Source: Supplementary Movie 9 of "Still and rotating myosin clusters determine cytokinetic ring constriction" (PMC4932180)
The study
The authors stand dividing cells upright in tiny moulded wells, so that the whole actin and myosin ring that divides the cell lies in one focal plane. They film the rings of fission yeast and of mammalian cells at high time resolution and compare how actin and myosin are arranged and behave.

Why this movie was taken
It is part of the drug tests. Fission yeast (Schizosaccharomyces pombe) cells are treated with 10 µM latrunculin A, which sequesters actin monomers. One ring is shown face-on in two grey panels of the same cell: left, actin (CHD-GFP); right, myosin (Rlc1-tdTomato, a tagged myosin light chain). The drug label is printed in the frames. Filmed at 27 °C; printed clock in mm:ss, from 00:00 to 11:12, about 3 s per frame. How long the drug had been present at 00:00 is not stated. Scale bar 2 µm.

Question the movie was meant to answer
With latrunculin A present, what do the actin and myosin signals around the ring do over time, and does the ring change in size or shape?

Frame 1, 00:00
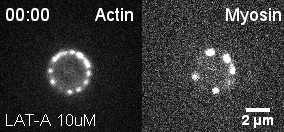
The actin and myosin ring of a fission yeast cell is seen here end-on. Formins normally nucleate its actin filaments at the cell's middle, myosin II pulls on them, and the ring closes as septum wall is laid down behind it. Filaments turn over quickly, so the ring depends on a steady supply of monomers. Latrunculin A sequesters those monomers, so the experiment asks whether actin and myosin keep their places, and whether the ring keeps its shape or closes, once assembly is starved.

The ring is still round, about 3.2 µm across along its bright centre line, close to the usual width of this yeast, so it has probably constricted little or not at all. Its actin is already uneven: one half of the circumference carries nearly joined, bright stretches, while the other half holds separate clumps with faint signal between them. Myosin is far sparser, in about five clusters with wide gaps. The clusters lie on the same circle but do not each clearly match an actin clump.

An untreated ring filmed in the same study carries nearly continuous myosin, so these clusters probably formed under the drug before 00:00. In a related yeast, S. japonicus, latrunculin A also makes ring myosin regroup into clusters [PMC5584170]. The exposure time is unknown, however. Some actin spots could instead be endocytic patches, which CHD also labels and which gather at the division site.

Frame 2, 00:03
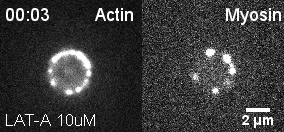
The ring holds its layout over these three seconds: the actin clumps and myosin clusters keep their places on a circle of unchanged size and shape, so neither constriction nor collapse is visible. Actin looks brighter and its stretches along one half now merge into a nearly continuous arc, but the cell interior brightens too. A gain in overall signal, from illumination, focus or display, therefore explains this better than new polymer, which would be surprising with monomers sequestered. The merged arc suggests that actin filaments do bridge the earlier gaps there, so that half is less broken up than it first looked.

Myosin remains in the same few clusters. The one on the sparser-actin side looks dimmer, but a single noisy frame cannot show that it is losing motors. Slow sliding cannot be excluded: myosin nodes in this yeast move at tens of nanometres per second in other work, only about 0.1 µm in this interval.

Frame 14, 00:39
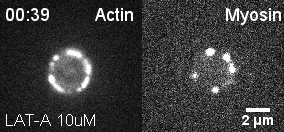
Actin is rearranging around the ring within seconds, while the myosin clusters and the ring's outline stay put. The long actin arc persists to about 00:21, then breaks into separate clumps. The flank opposite loses most of its signal by 00:27 and carries a bright stretch again by 00:39, when a neighbouring segment that was bright throughout has just faded. Gaps that refill are not simple one-way breakdown, so the early patchiness is weak evidence of drug damage, and my remark that new polymer would be surprising was too strong.

Endocytic patches assembling and dispersing beside the ring probably explain part of this, since they normally last tens of seconds. That would mean some monomer is still available. Existing filaments sliding or bundling could also contribute.

The five myosin clusters barely move, and the dim one persists. They are probably anchored at the membrane and do not follow the actin clumps. Constriction is still not detectable.

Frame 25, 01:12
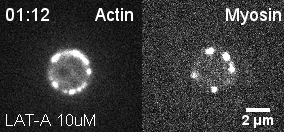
Actin is still being redistributed around a ring that keeps its size and round shape. The clearest case is a myosin-poor stretch, where a small actin clump fades by 00:51, leaves the site nearly empty at 00:54, and is followed by a new clump that is visible by 01:00 and brighter by 01:06. A gap separates it from its neighbour when it appears, which favours local assembly or arrival over sliding along the ring. Clustered endocytic patches remain the likeliest source, so sequestration is probably incomplete, although ring filaments rebundling could look similar.

Elsewhere, a stretch more than 1 µm long shrinks to one spot, and the flank beside the two adjacent myosin clusters thins after 01:00. The gap next to that flank fills from about 00:51, partly as a neighbouring segment reaches into it, so sliding may contribute there.

Losses and gains roughly offset, with no clear net actin loss. All five myosin clusters hold position while actin changes around them, strengthening the case for anchoring independent of these clumps.

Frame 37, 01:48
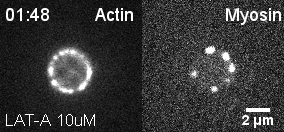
Actin continues to turn over around a ring of constant size, and by 01:48 it is spread more evenly than at any earlier point. Two long stretches dominate until about 01:30, then fade and break up by 01:42. The side with little myosin is nearly empty at 01:24 to 01:30, gains a separate clump at 01:36, and joins a bright flank by 01:48. This is another gap refilling from an isolated spot, so local assembly or arrival, probably of endocytic patches, still fits, and monomer sequestration looks incomplete.

Sliding may also contribute: beside the dim myosin cluster, a clump seems to shift roughly 1 µm along the ring from 01:12 to 01:24, although one spot fading as another brightens would look the same.

Actin beside the two adjacent myosin clusters dims strongly while those clusters stay bright and in place, so their position does not depend on a bright actin stretch. A faint sixth myosin spot shows at 01:48 where weak signal flickered before, so that gap probably holds some myosin.

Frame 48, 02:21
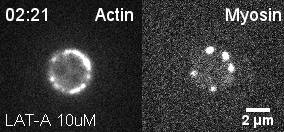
The ring's actin swings from nearly even to lopsided, while the myosin clusters and the ring's size and shape stay the same. Actin returns beside the two adjacent myosin clusters: a clump brightens there by 02:00, joins the neighbouring stretch by 02:09, and by 02:21 the bright arc reaches past the next myosin cluster as its other end dims. That last advance covers roughly 1 µm or more in six seconds, faster than formin elongation or myosin sliding measured in other work. The arc therefore probably grows by new actin patches appearing side by side, or by filaments regrouping, rather than by travelling as one body.

On the opposite flank, actin breaks into isolated spots by 02:15 and is dim by 02:21, yet its weak myosin cluster persists. Motors thus hold position through both gain and loss of actin. Because earlier gaps refilled, this thinning is not yet evidence of net loss.

The sixth myosin spot, between the bottom cluster and the farther of the two adjacent ones, persists as a faint, diffuse patch about twice as bright as the empty gaps. A small, loosely packed pool of motors therefore sits there.

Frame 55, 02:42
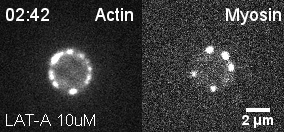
Actin keeps turning over, and its brightest accumulation moves to the opposite side of the top myosin cluster while the ring keeps its size and round shape. The arc beside the two adjacent myosin clusters recedes toward the top cluster by 02:30, then collapses between 02:36 and 02:39 to one spot and a dim chain. Meanwhile, a faint spot in the myosin-poor stretch between the top and weak clusters brightens at 02:24 and lengthens to over 1 µm by 02:36. A gap separates it from the shrinking arc at 02:27 to 02:30, so sliding of one body is unlikely; patches forming and dispersing side by side, or filaments regrouping locally, fit better.

The flank by the weak myosin cluster, dim at 02:21, refills, so that thinning was not net loss. All five main myosin clusters stay put, and the strongest actin now lies where none sits. The faint sixth cluster also keeps its place and brightness.

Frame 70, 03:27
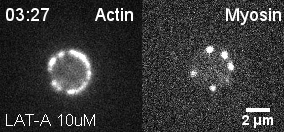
Actin keeps redistributing around an unconstricted ring, and its brightest region shifts from the myosin-poor stretch onto the side with the two adjacent myosin clusters. The accumulation spreads across the top myosin cluster by 02:48 and fades behind by 02:57. It looks like travel at tens of nanometres per second, compatible with sliding. By 03:12, however, it has broken into spots, before a new arc strengthens by 03:18 and reaches almost to the bottom cluster by 03:27. Successive local assembly and loss, with some sliding, therefore fits better than one moving bundle.

Actin near the weak myosin cluster brightens by 03:06, then leaves a gap by 03:18, again without displacing that cluster. All five main clusters hold position, and faint signal at the sixth site marks a small myosin pool there.

An untreated constricting ring filmed in the same study narrows by about 0.2 µm in 3.5 minutes. No such loss is evident here, consistent with blocked constriction or a ring not yet constricting.

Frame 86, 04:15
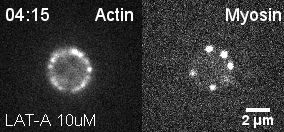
Actin around the ring first splits into beads and then blurs, while the myosin pattern and ring size do not change. The long arc beside the two adjacent myosin clusters breaks up by 03:42, leaving about ten actin spots roughly 1 µm apart. There are twice as many spots as bright myosin clusters, and several lie where little myosin is seen, so motors gathering actin into clumps cannot easily explain them all. Endocytic patches or locally bundled filaments remain plausible.

The beads keep trading brightness until 04:06, with a bright stretch below the weak myosin cluster growing and then fading. By 04:15 most look like faint haze, with two bright spots left on the side of the adjacent clusters. The actin line has also widened, from about 0.46 to 0.54 µm: its peak falls by about a fifth, but the signal summed across the line falls only about half as much. The ring has therefore mostly slipped out of focus in the actin channel. Some spots may also have dispersed, but this is not evidence of broad actin loss from monomer starvation.

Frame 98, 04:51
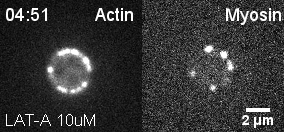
The actin ring comes back into focus with its actin largely intact, so the haze at 04:15 was not lasting loss from monomer starvation. The ring is still faint at 04:21. By 04:27 its line is narrow again and much of the circumference is bright, and by 04:33 actin is nearly continuous over the half containing the top and two adjacent myosin clusters. Near-simultaneous sharpening belongs to refocusing, but the later rearrangement is uneven and so probably real.

From 04:33 to 04:51, the arc's end near the weak myosin cluster recedes over 1 µm toward the top cluster, leaving a gap. Sliding at tens of nanometres per second could do this, as could patches dispersing in sequence. Meanwhile, a compact actin spot brightens close to the weak myosin cluster and another near the sixth site by 04:45, without obvious myosin gain at either.

All five main clusters keep their places, faint myosin persists at the sixth site, and the ring remains round and unconstricted. Actin can therefore still be reassembled or regrouped in the drug, while myosin stays apparently anchored.

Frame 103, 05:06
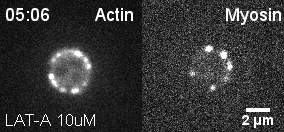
Actin is still being assembled and lost locally around an unconstricted ring, most clearly beside the weak myosin cluster. The compact actin spot that had brightened there by 04:45 fades between 04:54 and 05:00. A second spot appears about 0.6 µm away by 04:57, while the first is still visible, then brightens and extends into a short stretch by 05:06. Their coexistence argues against one spot sliding. A bright phase of roughly 15 s suits an endocytic patch, so some monomer is probably still available, although local filament bundling remains possible.

The arc over the top myosin cluster breaks into beads by 04:57 and dims by 05:06, leaving its brightest spot between that cluster and its neighbour. Actin near the sixth site also fades, yet faint myosin recurs there, strengthening the case for a small pool. The five main clusters stay put despite these exchanges, so myosin still appears anchored independently of bright actin, and the ring keeps its size and round shape.

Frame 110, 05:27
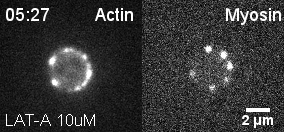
Actin keeps being gathered and lost locally while the myosin clusters hold position and the ring stays round and unconstricted. In the myosin-poor stretch between the top and weak clusters, diffuse, beaded actin gives way to one compact spot by 05:12, which brightens by 05:18 and persists to 05:27. The actin beside it thins as the spot grows, so existing filaments may be coalescing, though a new endocytic patch would look similar; motors are not obviously concentrated there.

Next to the weak cluster, the short actin stretch loses the end nearest that cluster by 05:18, leaving a spot below it. Actin between the top cluster and its neighbour peaks near 05:12, then splits and fades by 05:24. Meanwhile separate spots past the adjacent clusters join into an arc reaching toward the bottom cluster, crossing the sixth site, where myosin stays faint. One clump's roughly 0.5 µm shift in 20 s could be sliding, but the joining spots also suggest local assembly or rebundling. Again, there is no clear net actin loss.

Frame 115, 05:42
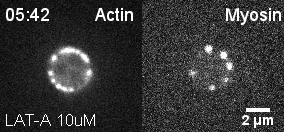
Actin swaps sides around a ring that keeps its size and shape. The compact spot between the top and weak myosin clusters lengthens at 05:30 and resolves into two by 05:33. By 05:36 only the part nearer the top cluster remains. The original spot's bright phase, roughly 20 s, suits an endocytic patch replaced by a neighbour, although a bundle of filaments loosening could look similar.

The arc running past the sixth site toward the bottom cluster thins from 05:36, and by 05:42 it is reduced mainly to a spot just beyond the adjacent clusters. Meanwhile, actin fills in between the top cluster and its neighbour, and a chain of spots builds from the weak cluster to the bottom one. Distant segments gaining and losing together argues against one bundle sliding round.

Myosin stays in place at the five main sites, and the sixth is now recognizable as a small cluster that persists while the actin beside it fades, further evidence that myosin is held independently of bright actin.

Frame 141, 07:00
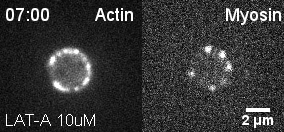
Actin turns over again around an unconstricted ring, this time emptying and refilling the side near the bottom myosin cluster. Actin there is bright at 05:54, but by 06:09 it is faint haze except for one compact spot near the sixth myosin site, while two long stretches line the opposite half. Separate spots return by 06:21 and extend into longer stretches by 07:00. They appear one by one in the haze, which favours local assembly, probably of endocytic patches, or rebundling of filaments, over one stretch sliding in.

The weak myosin cluster gives a clear test of anchoring. A bright actin spot lies beside it at 05:54 and lengthens away toward the top cluster. A separate spot forms on its other side at about 06:27 and is gone by 06:45, and by 07:00 a wide actin gap surrounds the cluster, which has neither left nor visibly followed the actin. The other four main clusters also hold position, and the sixth, though faint, is near its clearest.

The untreated constricting ring filmed in the same study narrows by about 0.4 µm in seven minutes. None is evident here, strengthening the case for blocked constriction, though a ring not yet constricting remains possible.

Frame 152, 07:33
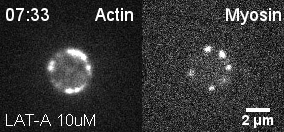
Actin goes from nearly even to strongly clustered within half a minute, while the ring's size, round shape and main myosin sites do not change. By 07:18 the circumference is mostly beads, with little signal from the sixth myosin site to the bottom cluster. Beads between the top cluster and its neighbour then merge into a bright arc by 07:27 as the bead on the top cluster's other side fades. Existing filaments may be coalescing there, though clustered endocytic patches would look similar.

Spots between the weak and bottom clusters collapse to haze from 07:18 to 07:21, whereas new spots at the bottom cluster brighten by 07:27, too separate to suggest one sliding bundle. A compact spot near the weak cluster appears by 07:09, is brightest around 07:15 and is gone by 07:27, a lifetime that suits a single endocytic patch. A short stretch about 0.6 µm nearer the top cluster replaces it and lasts to 07:33.

Bright actin now lies near four of the five main myosin clusters but not right at the weak one. That could reflect motors gathering filaments, but earlier mismatches make coincidence equally plausible.

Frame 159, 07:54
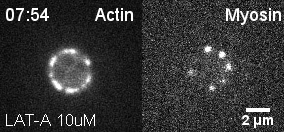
Actin spreads from a strongly clustered pattern into about six separated stretches, while the ring keeps its size and round shape. The bright arc between the top myosin cluster and its neighbour recedes from the top cluster by 07:39, splits into two spots at 07:42, and by 07:48 leaves one spot between the two adjacent clusters. Only diffuse actin then lies over the top cluster, where a new stretch brightens from 07:51. Loss followed by separate recovery favours local assembly, or regrouping of filaments, over one bundle sliding back.

Between the weak and bottom clusters, where almost no myosin is seen, spots brighten from haze by 07:39 and merge into a bright stretch by 07:48. Motor-driven gathering cannot easily explain this; clustered endocytic patches could, implying monomer is still available.

The main clusters stay put, as does the faint sixth. Actin now peaks to one side of the weak cluster and between the two adjacent ones, so the partial match at 07:33 was probably coincidental.

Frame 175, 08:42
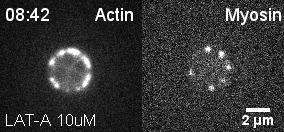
Actin thins across the lower part of the ring and then recovers, ending as separate bright stretches, while the ring keeps its size and round shape. The bright stretch by the bottom myosin cluster and the one near the sixth site fade to haze by 08:09. One compact actin spot remains between the weak and bottom clusters. By 08:18 that spot has dimmed and another has appeared about 0.8 µm away, near the bottom cluster. Sliding could carry it that far only by moving at nearly 90 nm/s, and faint actin remains at the old site, so a new endocytic patch or local bundling fits better.

By 08:33 about a dozen beads line the circumference, well over the number of visible myosin clusters. By 08:42 some have merged or brightened into long stretches, leaving actin gaps beside the weak and bottom clusters, yet both clusters stay put. Myosin still appears anchored independently of bright actin.

This recovery shows that actin can still be gathered in the drug, but it is not complete. The ring's average actin signal is now about 13% below its level in the second minute, while the cell interior has lost only about 4%, so a slow net loss of ring actin may be under way beneath the rapid turnover.

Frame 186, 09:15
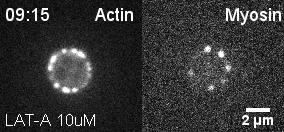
Actin shifts from long stretches into shorter ones and spots around a ring that keeps its size and round shape. The bright arc over the top myosin cluster shrinks sharply to one spot by 08:54, rebuilds partly as beads, then parts by 09:09. By 09:15 a stretch covers its neighbour. Meanwhile, actin at the sixth myosin site extends to the bottom cluster by 09:00, then breaks up after 09:03 to leave haze.

Beside the bottom cluster, one actin spot is visible by 09:00. A second appears about 0.8 µm away by 09:09 while the first persists, and both brighten, so one body sliding is ruled out. A new endocytic patch or local rebundling fits better. Another spot, between the top and weak clusters, lengthens toward the weak cluster, through either neighbouring assembly or sliding.

All five main myosin clusters hold position, and the sixth recurs faintly even after its actin thins. Actin still turns over without visible constriction.

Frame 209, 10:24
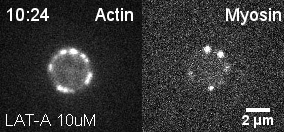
Actin still redistributes around a ring that neither narrows nor loses its roundness. The stretch between the top and weak myosin clusters is a long arc at 09:27, shrinks to a compact piece near the weak cluster by 09:39, and is mostly haze by 09:48. As it fades, bright actin builds across the circle, from the top cluster to the farther of the two adjacent ones. Such distant exchange favours local assembly, probably of endocytic patches, or rebundling. Actin near the bottom cluster also fades to haze by 10:12 and returns as a bright stretch by 10:24.

The myosin sites stay fixed, but the farther adjacent cluster starts to fade at about 09:30, even while actin peaks beside it. By 10:24 it has lost about a third of its signal relative to the other main clusters, which keep theirs. The faint sixth cluster next to it sinks nearly to the level of the empty gaps. Bleaching would dim all clusters, so this arc of the ring is probably losing motors, unless it is tilting out of focus.

The untreated constricting ring filmed in the same study narrows by about 0.6 µm in this time; none is evident here, further supporting blocked constriction despite continuing actin turnover.

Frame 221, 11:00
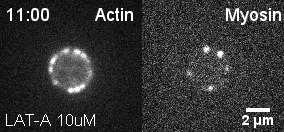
Actin turns over again around a ring that stays round and about 3.2 µm across. The clearest unit is one actin spot on the ring between the two adjacent myosin clusters, close to the farther one. It appears by 10:36, is brightest from 10:42 to 10:48, shifts only about 0.2 µm and is gone by 11:00. A lifetime near 20 s with so little movement suits an endocytic patch, whose actin lasts about 20 s in this yeast [PMC6977972], though a short-lived filament bundle could look similar.

The stretch near the sixth site fades by 10:36, and the one between the weak and bottom clusters is haze by 10:48. Spots at the bottom cluster and sixth site then fill in toward each other by 10:54, leaving a bright beaded arc by the bottom cluster at 11:00. Growth from separate spots again favours local assembly or rebundling.

All five main clusters hold position. The farther one stays weak throughout, at about 40% of its signal before 09:00 less, while the other four change little. Its dimming is thus local and lasting, which fits loss of motors, or a small tilt of that side out of focus, better than noise or bleaching.

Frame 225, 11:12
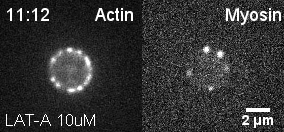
Actin still turns over in the drug as the record ends, while the ring stays round, about 3.2 µm across, and its five main myosin sites stay put. At the top myosin cluster, two actin spots with a gap between them fade to a smooth, diffuse arc by 11:06. From that arc a compact spot condenses in the former gap by 11:12. This could be existing filaments coalescing or a new endocytic patch. Between the two adjacent clusters a spot appears by 11:03 and lengthens toward the farther cluster, while actin beside the weak cluster is lost and beads fill in near the sixth site.

Over 11 minutes, the untreated constricting ring filmed in the same study loses about 0.7 µm of diameter. This cell therefore probably has blocked constriction, although a ring not yet constricting remains possible. Actin is not frozen, so monomer sequestration looks incomplete, or filaments can regroup without new assembly. It is slowly depleted, however: the ring's average signal is nearly a fifth below its level in the second minute, against about 5% for the cell interior, so bleaching alone probably does not explain it. Myosin clusters appear anchored independently of bright actin. The farther one's lasting weakness, not shared by the other main clusters, suggests local motor loss or tilt.

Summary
Fission yeast normally divides by having myosin II pull on formin-made actin filaments in a membrane-attached ring, which closes as septum wall grows behind it. Filament turnover needs free monomers, which latrunculin A sequesters. Here the ring stays round and about 3.2 µm across from 00:00 to 11:12. Its actin is patchy from the start and redistributes so fast that the pattern is largely new after about 15 s: lopsided at 02:21, nearly continuous over half the ring at 04:33, in separate stretches at 07:54 and beaded again at 11:12. The haze at 04:15 is mostly loss of focus. Beneath this turnover, average ring actin sinks by nearly a fifth after the second minute, more than the cell interior does (about 5%). Sites that empty and refill from isolated spots suggest local assembly, probably including endocytic patches, or regrouping of existing filaments. The five main myosin clusters keep their order and nearly their places while actin beside them comes and goes, so they are probably anchored at the membrane. A faint sixth cluster is present from the first minute, clearest around 05:15–07:00, and nearly gone after 10:00. From about 09:30 its neighbour, the farther of the two adjacent clusters, also fades strongly.

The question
The movie answers the descriptive question clearly for this one ring. Actin stays discontinuous but dynamic, with a modest slow decline. Myosin remains as separate, almost stationary clusters. All weaken gradually, partly by bleaching, and two fade on their own. Ring size and shape do not measurably change: the actin centre line measures 3.2 µm and the circle through the myosin clusters 3.2 µm at both ends of the record. What the drug causes is answered only partly. The movie has no pre-drug frames, the exposure time is unknown, and this ring might not yet have begun constricting. In the study's untreated movie, actin and myosin are both nearly continuous and the ring narrows from about 2.6 to 1.9 µm in 11 minutes. Blocked constriction and drug-induced myosin clustering are therefore likely. In S. japonicus, latrunculin A likewise turns ring myosin into clusters and abolishes its turnover, but there F-actin is lost, at a tenfold higher dose [PMC5584170].

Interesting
Actin spots appear and vanish within about 15–20 s (near the weak myosin cluster around 05:00; between the adjacent clusters from 10:36), close to the roughly 20 s lifetime of endocytic actin in this yeast [PMC6977972]. They could be patches still using monomer, surprising at this dose. Confidence is moderate. Imaging a patch marker such as fimbrin with a formin-filament marker, across drug doses, would test this.

Myosin clusters persist through actin gain and loss, suggesting anchoring independent of bright actin. Confidence is moderate: the whole myosin image, including the cytoplasmic haze, drifts roughly 0.5 µm relative to the actin image, so fine matching is unreliable. Lost myosin turnover could also keep clusters in place. Bead-registered imaging with a membrane-anchor marker such as Mid1 or Cdc15, plus complete actin removal, would test it.

The top cluster and its neighbour approach along the ring from about 1.5 to 1.25 µm, mainly between 01:00 and 08:00, and then stop, refining "hold position". Residual pulling or membrane creep could cause this. Confidence is low to moderate. Tracking many rings with and without myosin II activity would separate them.

